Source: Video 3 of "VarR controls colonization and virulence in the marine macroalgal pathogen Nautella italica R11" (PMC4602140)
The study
The authors work with the marine bacterium Nautella italica R11, which can cause bleaching disease in the red alga Delisea pulchra. They replaced its luxR-type gene varR to make a mutant (ΔvarR), put the wild-type gene back on a plasmid (CΔvarR), and compared the strains on algae and in laboratory tests.

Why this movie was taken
It belongs to the infection assay and should show a D. pulchra sporeling inoculated with CΔvarR; the match rests on file number and text, as the frames carry no label. Sporelings were grown without bromide so they lack furanone defences, treated with antibiotics, rinsed, given 10^6 CFU per ml bacteria and kept at 24°C with shaking for 5 days. Single light-microscope view; no fluorescent marker is described, and the algal cells contain photosynthetic pigment. Frame interval, any focus changes and scale are not stated; no clock or scale bar is visible.

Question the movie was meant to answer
With this strain, what is the condition of the algal cells and their pigment, and where, if anywhere, are bacteria found relative to the algal surface and cells?

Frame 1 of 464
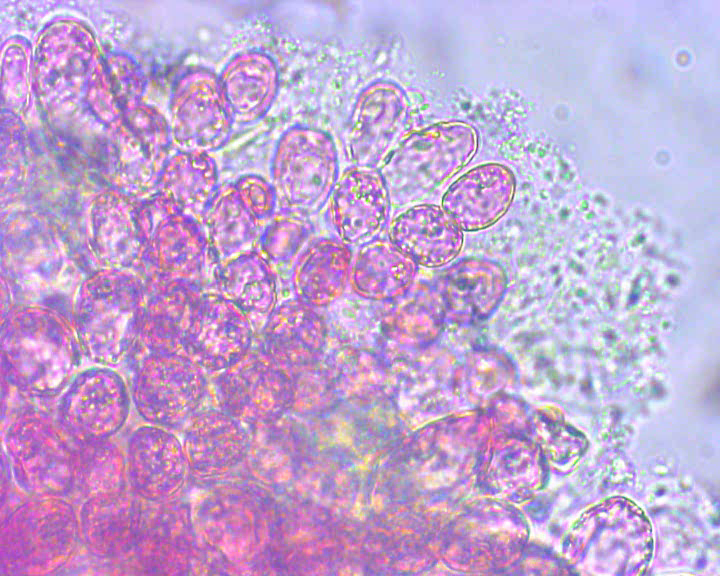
The tissue is the margin of a *Delisea pulchra* sporeling, a young red alga whose walled cells normally sit in a shared gelatinous matrix and photosynthesise with plastids carrying chlorophyll and phycobilin pigments, chiefly phycoerythrin. *D. pulchra* normally makes brominated furanones, which in other work interfere with bacterial colonisation and signalling; grown without bromide, this sporeling lacks that barrier. The presumed inoculum, CΔvarR, has its LuxR-type regulator VarR restored from a plasmid, so the assay asks whether that restores the ability to colonise, invade and bleach the host.

Most algal cells still hold pigment, densest in the thicker tissue, but pigmentation is uneven: several cells at the margin are pale, with clear interiors or contents drawn into patches. Many outer cells are rounded and loosely attached, which could reflect weakened matrix, pressing of the preparation or ordinary sporeling form. Along the margin, a broad cloud of tiny particles clings to the tissue and reaches between the outermost cells, probably bacteria held in a biofilm-like matrix, perhaps mixed with algal debris. The granules inside cells could be plastids, floridean starch or bacteria; a single frame cannot separate these, so invasion remains open until motion or focus helps.

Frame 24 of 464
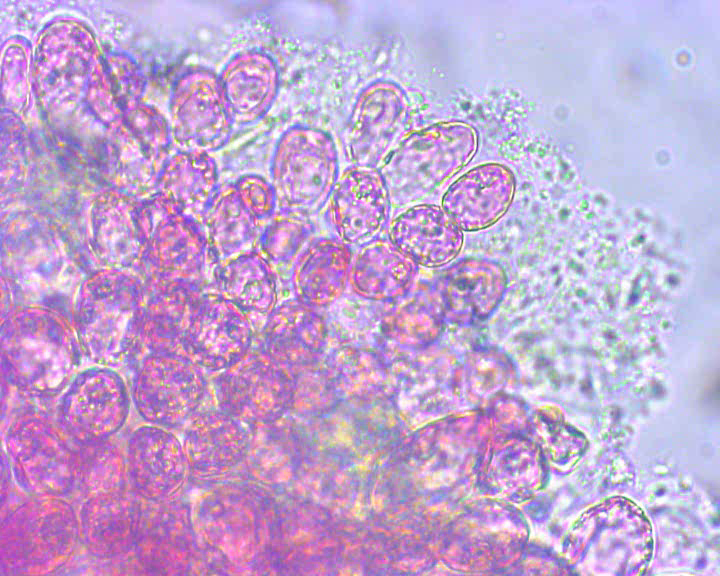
Small bodies are already jostling inside several walled algal cells, while the walls around them stay fixed. In the oval marginal cell, the rounder granule-filled cell beside it and a round, well-outlined cell deeper in the tissue, bright bodies change spacing from frame to frame, whereas the contents of the large pale marginal cell barely change. Such a difference between cells in similar focus points to real motion. In earlier work on this pathogen, bacteria moving within the confines of an algal cell were the criterion for invasion, and entry left the cell walls without visible damage (PMC3230580). These walled, pigmented cells fit that picture, so the bodies are probably bacteria, although algal inclusions in Brownian motion would jostle too.

The outer cloud is almost entirely still, as cells held in a shared matrix would be. At its fringe two short rods pivot in place, turning end-on and back within a few frames without leaving. They look like bacteria tethered at one end, which supports reading the cloud as a bacterial cover. No algal cell bursts or loses pigment.

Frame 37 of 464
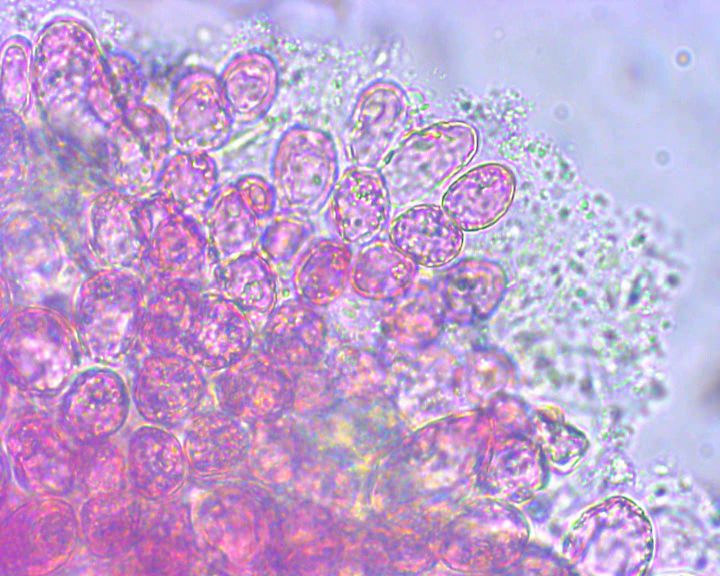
The small bodies keep jostling inside the same walled cells, while the algal walls, their pigment and the outer bacterial cover show no change. Motion differs from cell to cell: the oval marginal cell and its granule-filled neighbour rearrange their bright bodies, whereas the inclusions of the large pale cell next to them hold still. If the moving bodies are bacteria, invasion is patchy and includes cells that have not lost their pigment; if they are algal inclusions, the cells differ in how fluid their contents are.

The condition of the host is patchy too. Among still-pigmented cells, just inside the margin, lies a small pale, granular area with no clear cell wall. It could be an emptied cell, or a matrix-filled gap that bacteria have entered; an out-of-focus layer could look the same. Its grains stay put, unlike the bodies in the active cells, so any bacteria there are held in place.

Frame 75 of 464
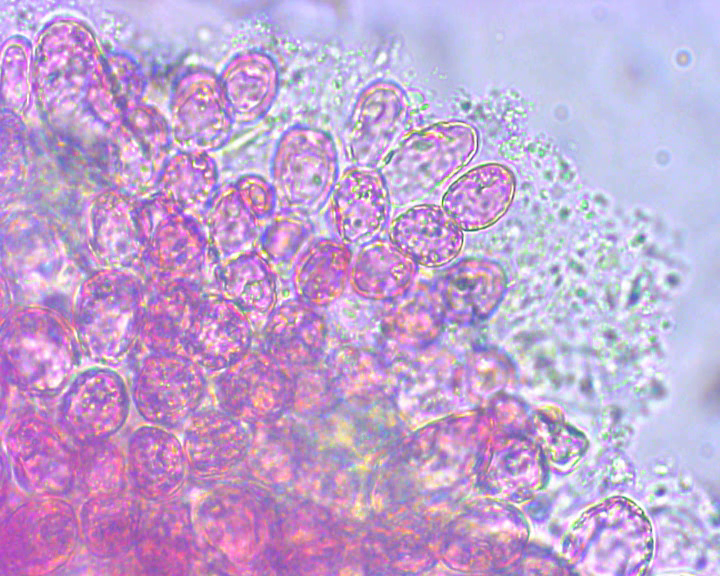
Moving bodies occur right beside the pale interior patch. The pigmented cell that borders it holds a compact cluster of bright bodies that shuffle among themselves, while its wall and pigment stay unchanged. The oval marginal cell and the round cell deeper in the tissue also keep rearranging their contents. Bacteria multiplying as a small group inside a host cell would look like this, but so would algal inclusions loose in one pocket of the cell.

The pale patch itself stays still: its boundary neither spreads into neighbouring cells nor closes, and its fine grains change no more than the fixed outer cover does. It therefore behaves like anchored material, such as attached bacteria, wall polysaccharide or the remains of a cell, and not like fluid full of free swimmers. It remains a candidate site of bacterial entry between cells or into a damaged one. The pigmented cells around it show that any damage here is local, not a uniform collapse of the tissue.

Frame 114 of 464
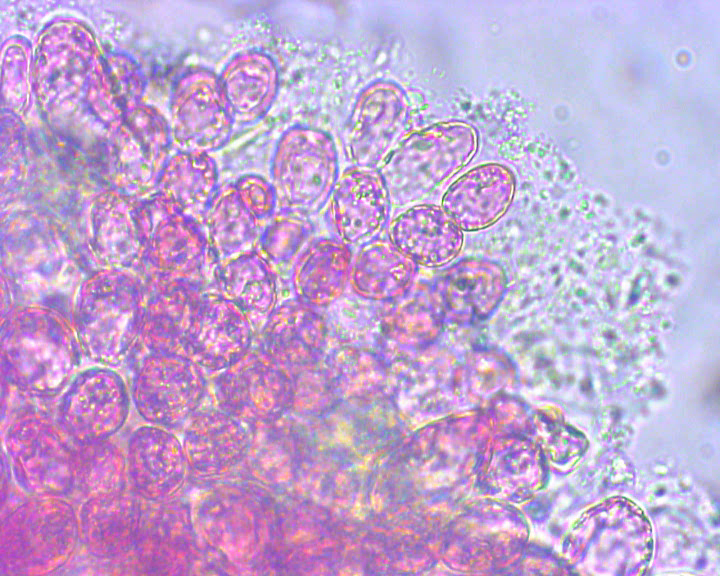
Bodies go on jostling inside the active cells without net direction, while the pigmented walls, the bacterial cover and the pale patch stay fixed. Bleaching, lysis and spread of the patch are all too slow to register, so the movement inside cells is the only activity of the infected margin at this speed.

Deeper in the tissue, a hazy zone lacks both the phycoerythrin tint and the crisp cell outlines of its neighbours, and a similar zone lies near the opposite edge of the tissue. These could be clusters of bleached or collapsed cells, where phycobilins have been lost and chlorophyll or carotenoids probably dominate the remaining tint. They could equally be biofilm or debris lying above or below the focal plane. Their tint stays steady, so no pigment loss is being caught as it happens, and nothing inside them moves detectably. If they are bleached, the damage is scattered among cells that still hold pigment.

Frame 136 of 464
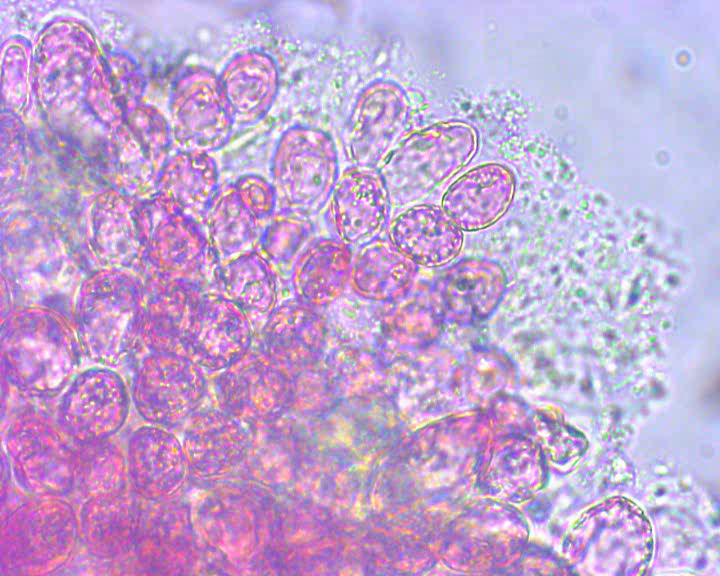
The pale patch between pigmented cells gives a clearer clue. A small pair of short, elongated bodies near its centre holds the same place and orientation throughout, and the fainter grains around it are equally still. Freely swimming bacteria would not stay put like this, so the patch is anchored, perhaps by matrix, gelled wall polysaccharide or the remains of cytoplasm. The bodies resemble the short rods at the fringe of the outer cover, so they could be attached bacteria; fragments of a dead cell remain possible, since shape alone cannot identify them.

The contrast with nearby walled cells is useful. In the oval marginal cell and the round cell deeper in the tissue, bright bodies keep changing spacing inside intact walls. Any bacteria in the patch are therefore fixed in matrix, while those that may be inside cells lie in more fluid surroundings. Host walls and pigment show no change.

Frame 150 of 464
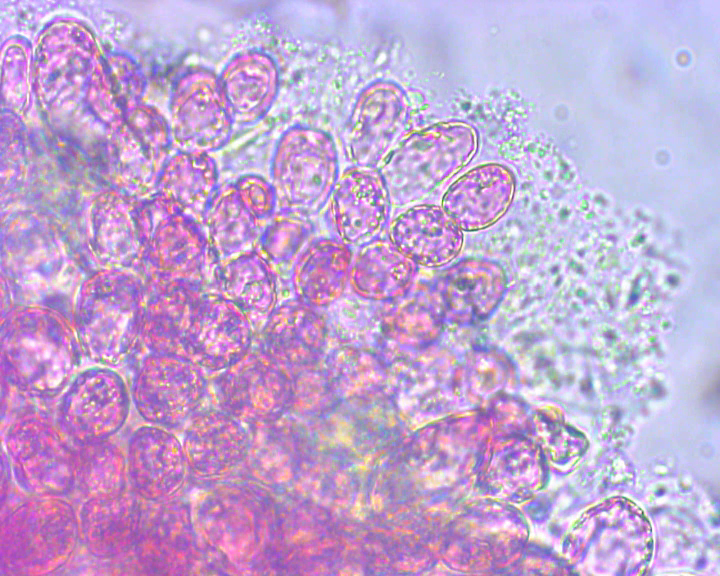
The infected margin still divides into moving cell contents and fixed surroundings: bodies jostle in the oval marginal cell, its granule-filled neighbour and the round cell deeper in the tissue, while walls, bacterial cover and the paired bodies in the pale patch hold their places.

The stable pattern within some pale outer cells qualifies my reading of them as possibly bleached. In the large cell at the lower tissue edge, pigmented bodies line the wall around a clear centre and stay there. Red algal cells often carry plastids in a thin layer of cytoplasm around a large vacuole, so this cell could look pale simply because its centre holds no plastids. Its intact outline and retained pigment suggest that it has not collapsed, though partial pigment loss before filming is possible. Clear centres alone therefore do not show bleaching. Nor do the still, wall-lining bodies show bacterial entry; they behave as plastids held in cytoplasm would, unlike the loose bodies in the active cells.

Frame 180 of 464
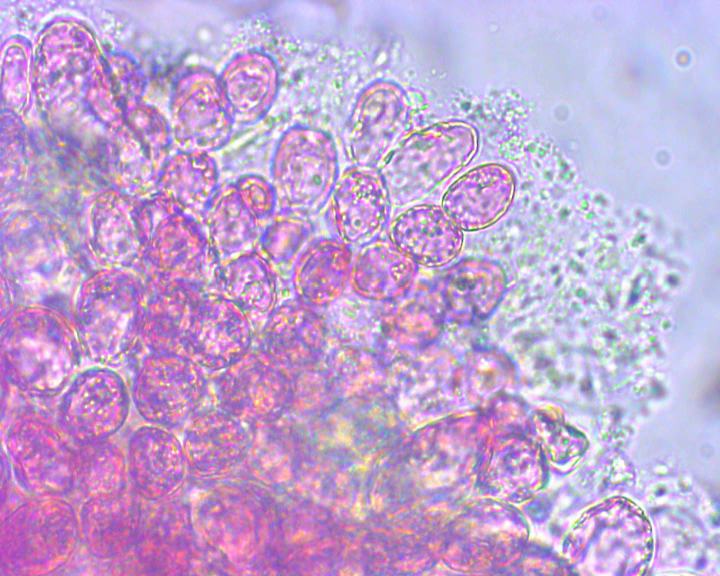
The pigmented cell beside the pale patch keeps shuffling its cluster of bright bodies inside an unchanged wall, and the paired bodies in the patch stay put. Bleaching, lysis and dispersal of the outer cover remain too slow to register.

One more candidate for bacterial entry lies nearby: a single small, refractile body sits in the gap where several pigmented cells meet, and it holds its position throughout. A bacterium trapped in the gelatinous matrix between cells would stay fixed like this, but so would a wall fragment or a starch grain released from a damaged cell. If it is a bacterium, it has reached the space between cells whose walls look intact and which still hold pigment, so penetration between cells would not require those neighbours to have bleached. Its stillness beside a cell whose contents move fits the idea that matrix immobilises bodies outside cells while the cell interiors leave them freer.

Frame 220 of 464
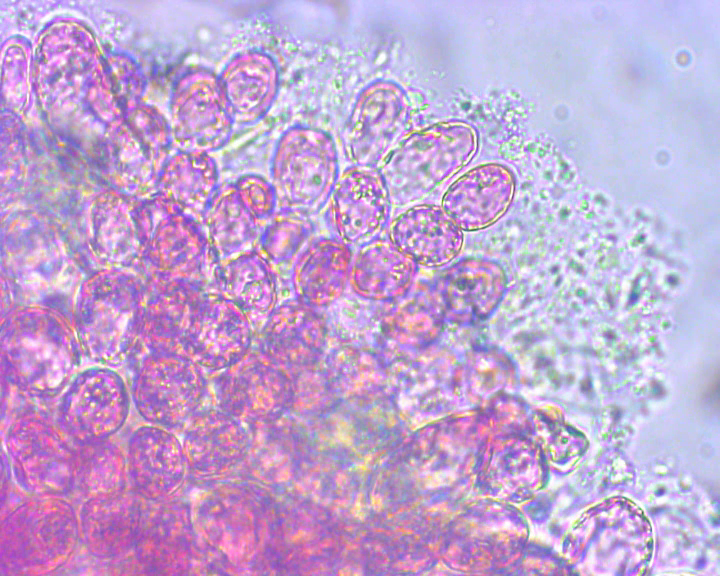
The bodies inside the active cells keep jostling in a confined, random way. In the round, well-outlined cell and the oval marginal cell they change spacing from moment to moment, wander a short distance and stay within the same part of the cell, while the walls, the paired bodies in the pale patch and the refractile body between cells hold still. Bright bodies packed into the narrow base of a cell with a large pale pocket, next to the round cell, shift among themselves especially strongly.

Random, short-range motion means that no body is seen swimming across a cell. Small algal inclusions in fluid contents would jiggle this way by Brownian motion. Crowded bacteria, or bacteria without active flagella, would do the same, so a missing swimming path does not exclude them. Movement of bacteria within the algal cell is the sign by which invasion by this pathogen has been scored (PMC3230580). These cells therefore meet that description, yet they keep their walls and pigment.

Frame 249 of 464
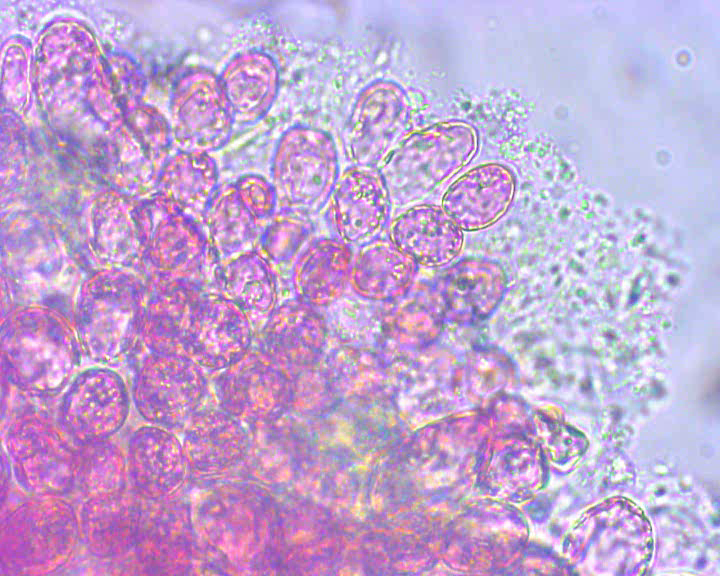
The small bodies inside the pigmented cells are still rearranging. In the round, well-outlined cell, bright bodies change their spacing without drifting to one side, while the wall stays fixed. The neighbouring cell with a large pale pocket keeps the outline of that pocket, yet the bodies crowded at its narrow base go on shifting. Bodies in fixed matrix just outside the tissue show no such change, so movement of the whole tissue or of the focus cannot explain it.

The bodies must lie in fluid contents: a vacuole, cytoplasm loosened by injury, or space that bacteria have occupied. They stay spread through the cell and none follows a clear swimming path, so Brownian motion probably carries them whether they are bacteria or algal inclusions. Retained pigment shows that these cells are not fully bleached, but not that they are healthy or free of bacteria. The bacterial cover outside remains lodged in place.

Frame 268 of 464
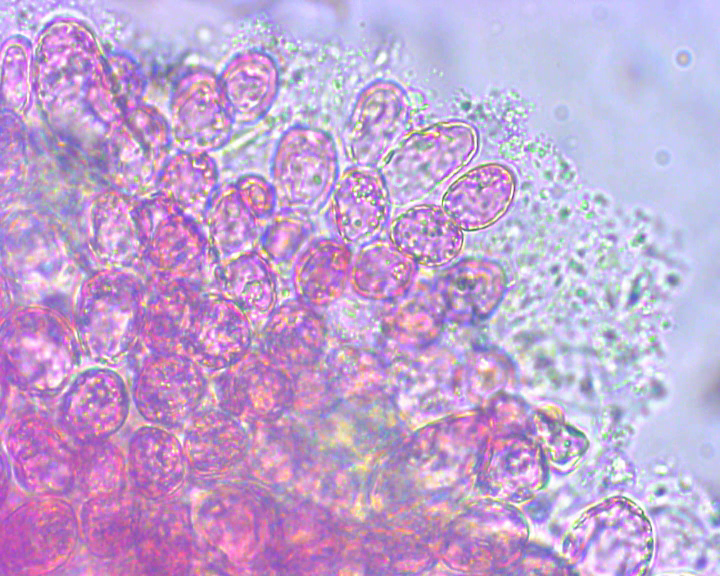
The infected tissue stays structurally steady, but the contents of its cells differ in how freely they move. In the round, well-outlined cell, the bright bodies again change spacing with no net drift. In the pigmented cell beside it, a pair of granules keeps its place. The oval cell near the margin also rearranges its bright bodies inside a fixed wall.

The moving bodies are probably loose in fluid contents in some cells, while comparable granules are held in firmer cytoplasm or against plastids in others. If they are bacteria, invasion has reached some cells and spared their neighbours; if they are algal inclusions, the mix could be ordinary variation or early, patchy injury. Nothing follows a swimming path, so motion alone does not choose between these. Cells with moving bodies keep their pigment, and neither bleaching nor release of the outer bacterial cover is visible.

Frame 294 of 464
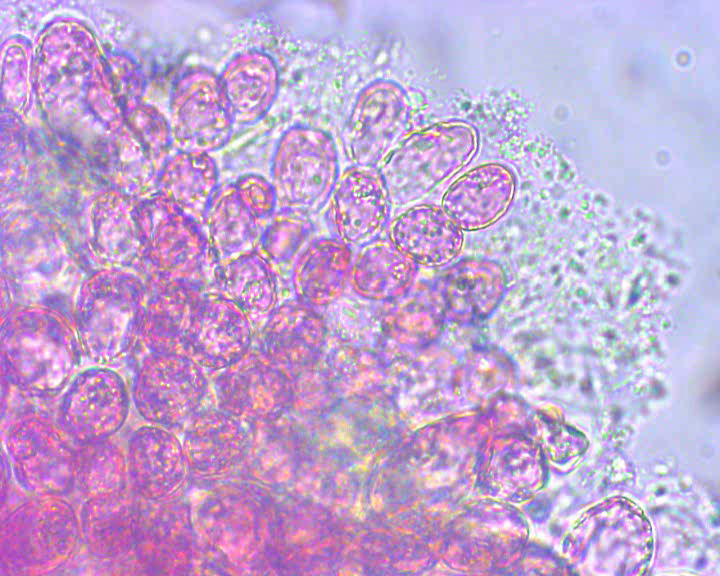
Small bodies inside several walled cells are still rearranging, while the bacterial cover outside keeps its pattern. In the oval marginal cell, the bright bodies change spacing within a fixed wall. In its granule-filled neighbour individual bodies brighten and fade as they shift, with no lasting rise in their number, and the round cell deeper in the tissue reshuffles again.

These bodies must therefore sit in fluid enough contents to move, or to pass in and out of focus, whereas the equally fine outer particles are probably held in matrix. The steady number gives no sign of bacteria multiplying or entering during this interval, though growth would be too slow to expect here. Confined bacteria would move this way, and so would algal inclusions in Brownian motion; no directed path separates the two. Walls and pigment stay unchanged, so if bacteria are inside, they occupy cells that have not yet fully bleached.

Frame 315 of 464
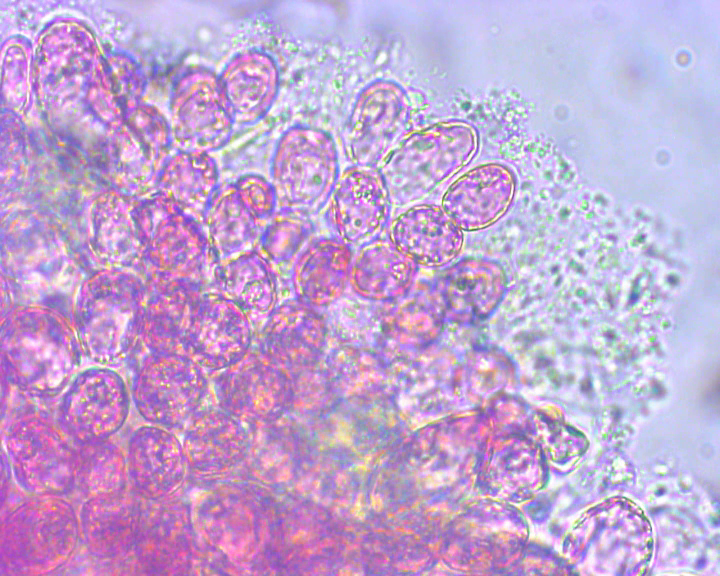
The oval marginal cell keeps reshuffling its bright bodies inside a fixed wall, with no net drift and no lasting change in their number. Such back-and-forth fits small bodies jiggling in fluid contents, or rising and sinking through focus, better than active travel. Confined bacteria and loose algal inclusions would both do this.

Its large, pale neighbour behaves differently. A single compact inclusion and some fine streaks near the cell's narrow base hold their places throughout, so these contents are probably anchored, perhaps by cytoplasmic strands or the peripheral cytoplasm. Pallor therefore does not go with loose contents here: the more pigmented cell has the freer bodies. That weakens movement as a sign of bleaching. If the moving bodies are bacteria, entry can precede pigment loss.

Walls, pigment, the paired bodies in the pale patch and the outer bacterial cover show no directional change.

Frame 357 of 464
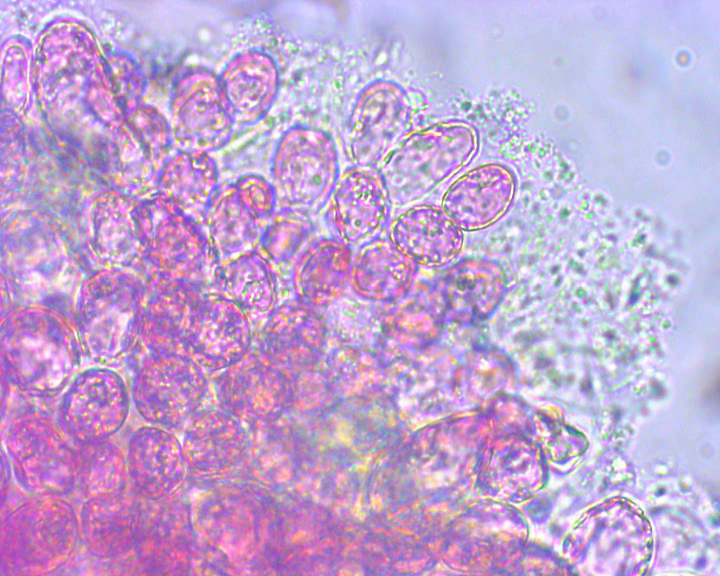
Bodies keep jostling inside pigmented cells well behind the margin, so moving contents are not restricted to cells facing the bacterial cover. In the round, well-outlined cell and several neighbours, bright points change spacing without net drift, while walls and the large pale pocket nearby stay fixed. If these are bacteria, they have passed beyond the surface layer of cells; if they are algal inclusions, fluid contents are widespread.

In the pigmented cell beside the pale patch, the cluster at one end is rearranging more strongly than before. A body on its inner side shifts out toward the clearer part of the cell, and a fainter one lies just beyond it. The cluster is therefore a loose group, not a fixed organelle, but something still confines most of it, perhaps a vacuole or pocket of cytoplasm. A small bacterial colony or a group of algal inclusions would both look like this.

No cell visibly bleaches or bursts, and the outer bacterial cover stays lodged in place.

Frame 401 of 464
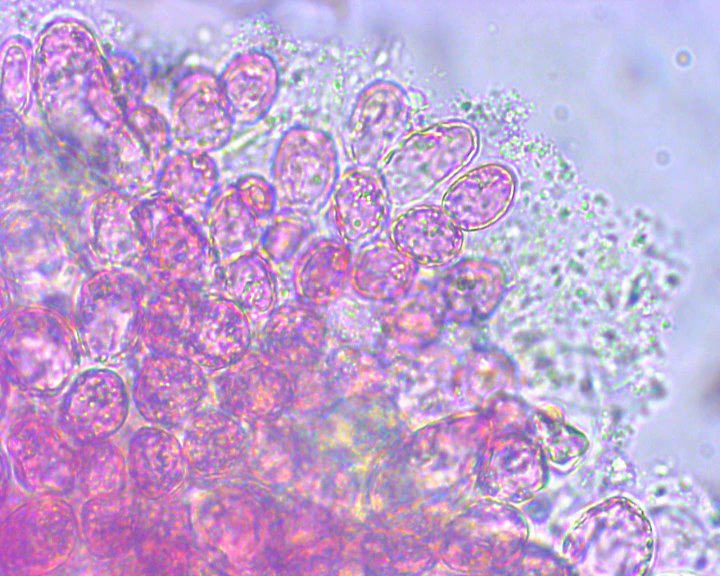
Bodies in the pigmented interior cells are still rearranging with no net direction, while the tissue around them stays fixed. In the round, well-outlined cell, neighbouring bright bodies draw together and part again inside an unchanged wall. This fits confined bacteria, or algal inclusions in Brownian motion, within fluid contents.

Close by, a row of tiny refractile bodies lies just above the round cell, at the narrow base of the cell with the large pale pocket. The row stays in the same band, but its members shift, brighten and dim within it, unlike the fixed refractile body between pigmented cells. They are therefore confined without being glued in place, probably in fluid inside the base of the cell, or possibly in a slit between the two walls. Bacteria squeezed into such a space would look like this, and so would inclusions pushed aside by the pocket.

No cell loses pigment or bursts, and the outer bacterial cover stays attached. Entry and any bleaching happened before filming; only the movement of bodies inside cells is seen under way.

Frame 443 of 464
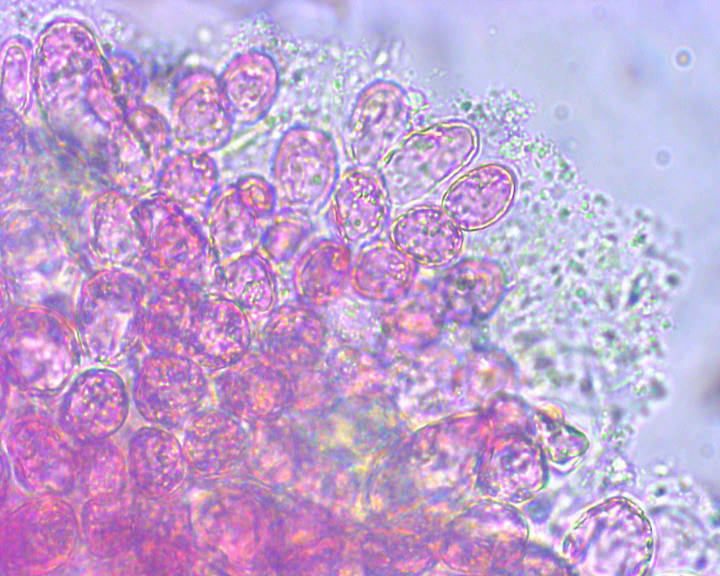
The host tissue and its presumed bacterial cover remain in the same state: cells keep their walls and pigment, the outer particles stay lodged, and the paired bodies in the pale patch hold their place. Small bodies in the pigmented interior cells still change spacing with no net direction. In the pigmented cell beside the pale patch, one body now appears just outside the cluster, so the group is loosely held.

A narrow oval cell near the margin helps to explain the mixture of still and moving contents. One larger, round inclusion keeps its position while finer bright points around it move. The inclusion is probably anchored in peripheral cytoplasm or simply too large to jiggle noticeably, whereas smaller bodies in fluid would show more Brownian motion. Fixed and loose contents can therefore coexist within a single cell, so neither is a reliable sign of its health. The fine points could be confined bacteria, but none follows a swimming path.

